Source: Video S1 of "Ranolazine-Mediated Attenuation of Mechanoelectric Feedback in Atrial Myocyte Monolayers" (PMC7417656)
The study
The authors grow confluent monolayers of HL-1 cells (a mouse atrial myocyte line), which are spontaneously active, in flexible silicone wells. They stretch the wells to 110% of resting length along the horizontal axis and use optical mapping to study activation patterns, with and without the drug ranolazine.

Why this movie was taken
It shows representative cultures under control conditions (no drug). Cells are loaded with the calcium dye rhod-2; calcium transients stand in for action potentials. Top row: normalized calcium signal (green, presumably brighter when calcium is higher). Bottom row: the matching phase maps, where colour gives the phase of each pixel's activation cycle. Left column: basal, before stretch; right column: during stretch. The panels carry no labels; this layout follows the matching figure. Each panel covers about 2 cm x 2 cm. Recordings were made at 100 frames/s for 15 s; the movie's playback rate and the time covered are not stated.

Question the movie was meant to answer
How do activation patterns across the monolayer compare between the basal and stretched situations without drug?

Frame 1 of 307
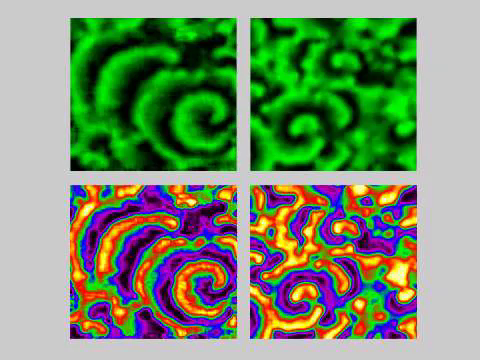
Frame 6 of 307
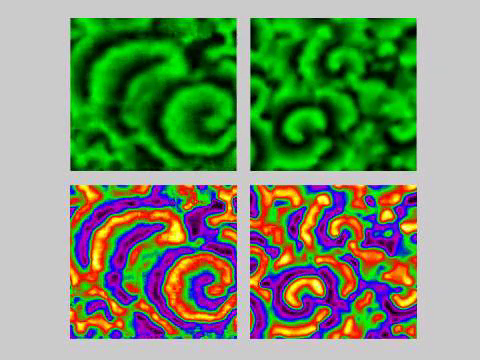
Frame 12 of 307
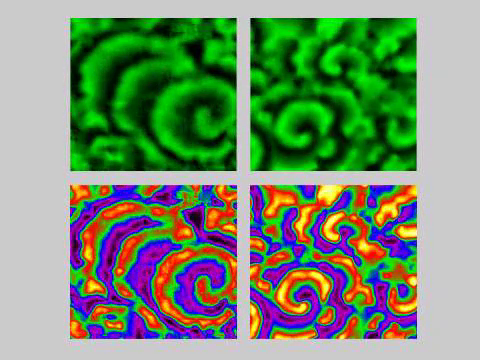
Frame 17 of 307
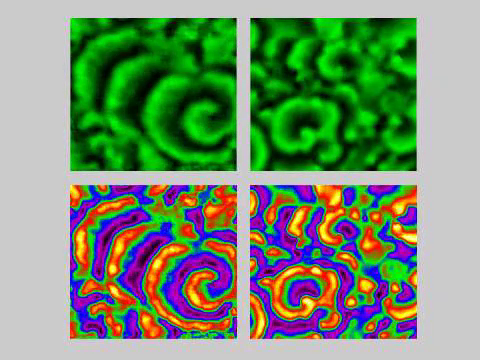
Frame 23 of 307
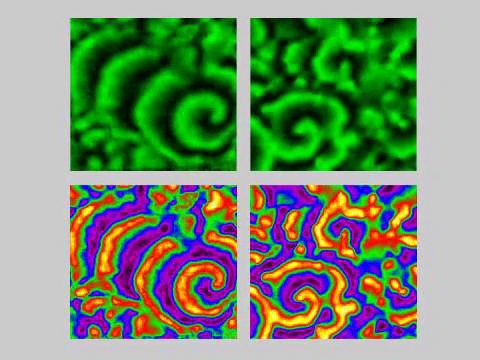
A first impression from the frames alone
The fragmented pattern may be quasi-periodic rather than turbulent. With the periods in the notes, nine lower turns (about 222 frames), seven upper turns (about 223) and eight right-margin turns (about 226) nearly coincide. The sheet should then almost repeat itself after roughly 222-226 frames. Frames 6 and 228, and 63 and 288, do show similar states of the lower and upper curls. If the short fronts between them also repeat, the apparent disorder is largely an ordered overlap of steady sources at different rates, not ongoing wave breakup. This differs mechanistically from fibrillation-like activity, though both give fragmented phase maps.

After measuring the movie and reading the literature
Stretched sheet: steady rotors surround one irregular zone
In the one stretched heart-cell sheet filmed, most of the seemingly chaotic picture is a patchwork of five steadily beating areas with different rates, and the interior part nearly repeats after about 223 frames, but a zone of about one sixth stays irregular.

The tests that would settle this, the full 15 s, unnormalised data and more cultures, could not be run. What follows is one stretched culture over 307 frames, about 1.4 recurrence intervals.

The reader proposed that the fragmented sheet is an ordered overlap of steady rotors, predicting a near-return after 222-226 frames. The rotors are indeed steady: five of five territories keep sharp periods, 24.72, 31.88, 28.34, 22.82 and 41.55 frames. The three interior ones nearly realign at 222-226. The top strip does not, so the whole panel returns best at 250; without the left and top strips, 223 is best (0.71).

The proposed refutation was that borders fail to repeat. One of three zones between the interior territories clearly repeats. The lower|upper border reaches 0.76 at 223, above all 200 surrogates, and holds for every border width tried. The lower|right gap (0.36, p=0.105) and upper|right zone (-0.14) do not pass. The right-centre zone, 16% of the panel, neither repeats (0.05, p=0.68) nor can be forecast.

The successful border holds no order beyond its neighbours. Their two tones forecast it (R2 0.68), and what remains after subtracting them does not recur (0.04). Filtering or alternating arrival of two fronts would look alike, so whether waves break there is untested.

The sheet is therefore mixed: steady sources around an irregular patch. That is the classical picture of fibrillatory conduction, and recurrence analysis separates such regions in simulations.

The comparison with the unstretched panel narrows the claim further. Territories number four before and five during stretch; the clear difference is that the largest shrinks from 60% to 25% of the panel. Unforecastable area does not fall: 12-14% before, 14-16% during, and 17-19% inside the strips. I withdraw my earlier statement that it is unchanged. In the ranolazine movie, one territory covers 76% and 85%.

Two of the five territories are strips meeting the interior along nearly straight, axis-parallel lines. A wall, edge or seam is more likely than wave dynamics, but its cause is unknown. The coincidence at 223 is numerical: the upper/lower ratio is 1.2899, not 9/7 (1.2857).

The paper describes wavebreaks and secondary rotors and gives one frequency and regularity value per culture. None of its seven figures maps frequency or tests recurrence. What remains new is a case, not a kind.

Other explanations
(1) Whole sheet quasi-periodic (the reader's full claim): about 5%. Against: 1 of 3 interior zones between territories clearly repeats, and the right-centre zone does not.
(2) Turbulent breakup over most of the sheet: about 3%. Against: 71-73% of the panel is forecast by one tone with R2>=0.5.
(3) Lower|upper border repeat is only linear mixing of its two neighbours, optically, by the Gaussian filter or by which front arrives: about 55%. For: two tones explain R2 0.78 in sample; added combination tones worsen the forecast, 0.61 against 0.68; the residual does not recur. Against: 20 short-lived phase singularities are counted there, but two superposed tones would also create singularities, so this does not decide it. The repeat itself stands; it simply follows from its neighbours.
(4) Irregular zone is amplified weak-signal noise: about 20%. For: per-pixel normalisation hides amplitude. Against: power concentrated near 25-42 frames and travelling bands.
(5) 9:7 locking of upper and lower rotors: about 5%. Measured ratio 1.2899 against 1.2857.
(6) Straight borders of left and top strips (x=20.3 +/- 1.3 px, slope -0.001; y about 18) are a wall, sheet edge or processing seam rather than wave dynamics: likely, cause not shown.

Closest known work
Nearest: PMC4850202 (opened, passages), review: steady rotors sustain disorganised surroundings by fibrillatory conduction and organisation breaks down at edges. Same mechanism; hearts, not stretched monolayers.
PMC3465829 (opened, passages), review of AF frequency mapping, citing Skanes 1998 on spatiotemporal periodicity in sheep atria. Same: periodic sources within apparent fibrillation.
PMC7983010 (opened, passages): rat VF, organisation as the area share of the largest frequency region, the same measure that differs most here; other tissue and intervention.
PMC10363137 (opened, passages): recurrence analysis separates regular from chaotic regions in simulated atrial tissue. Same method; simulation.
PMC4452796 (opened, passages): rat monolayers on silicone, rhythm instability; no multi-rotor periodicity.
Left as new: only the case, a stretched HL-1 sheet with 5 measured territories and an incomplete 223-frame return.

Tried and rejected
Withdrawn from my first report: 'unpredictable area is the same before and during stretch (12% and 13%)'. Those figures took the better of two fits on the test frames; with one fixed model and three train/test splits stretch is higher in all three, more so inside the strips, while the ranolazine pair goes the other way (8-9% to 6-7%).
Also withdrawn: 'stretch adds territories' (4 to 5 only) and the use of singularities as evidence of real breaks at the border.
Whole-panel lag as the test: confounded by the strips. Combination tones: no held-out gain. 22.8/24.7 bleed-through: the difference is inside the spectral resolution, so leakage (inference). Recurrence of singularity positions: weak, 0.26 at 220 lower|upper, 0.36 at 197 lower|right, 0.08 at 198 unassigned; not supportive of 222-226 outside lower|upper. My singularity counts (46 stretched, 29 basal per frame) are not comparable with the paper's.

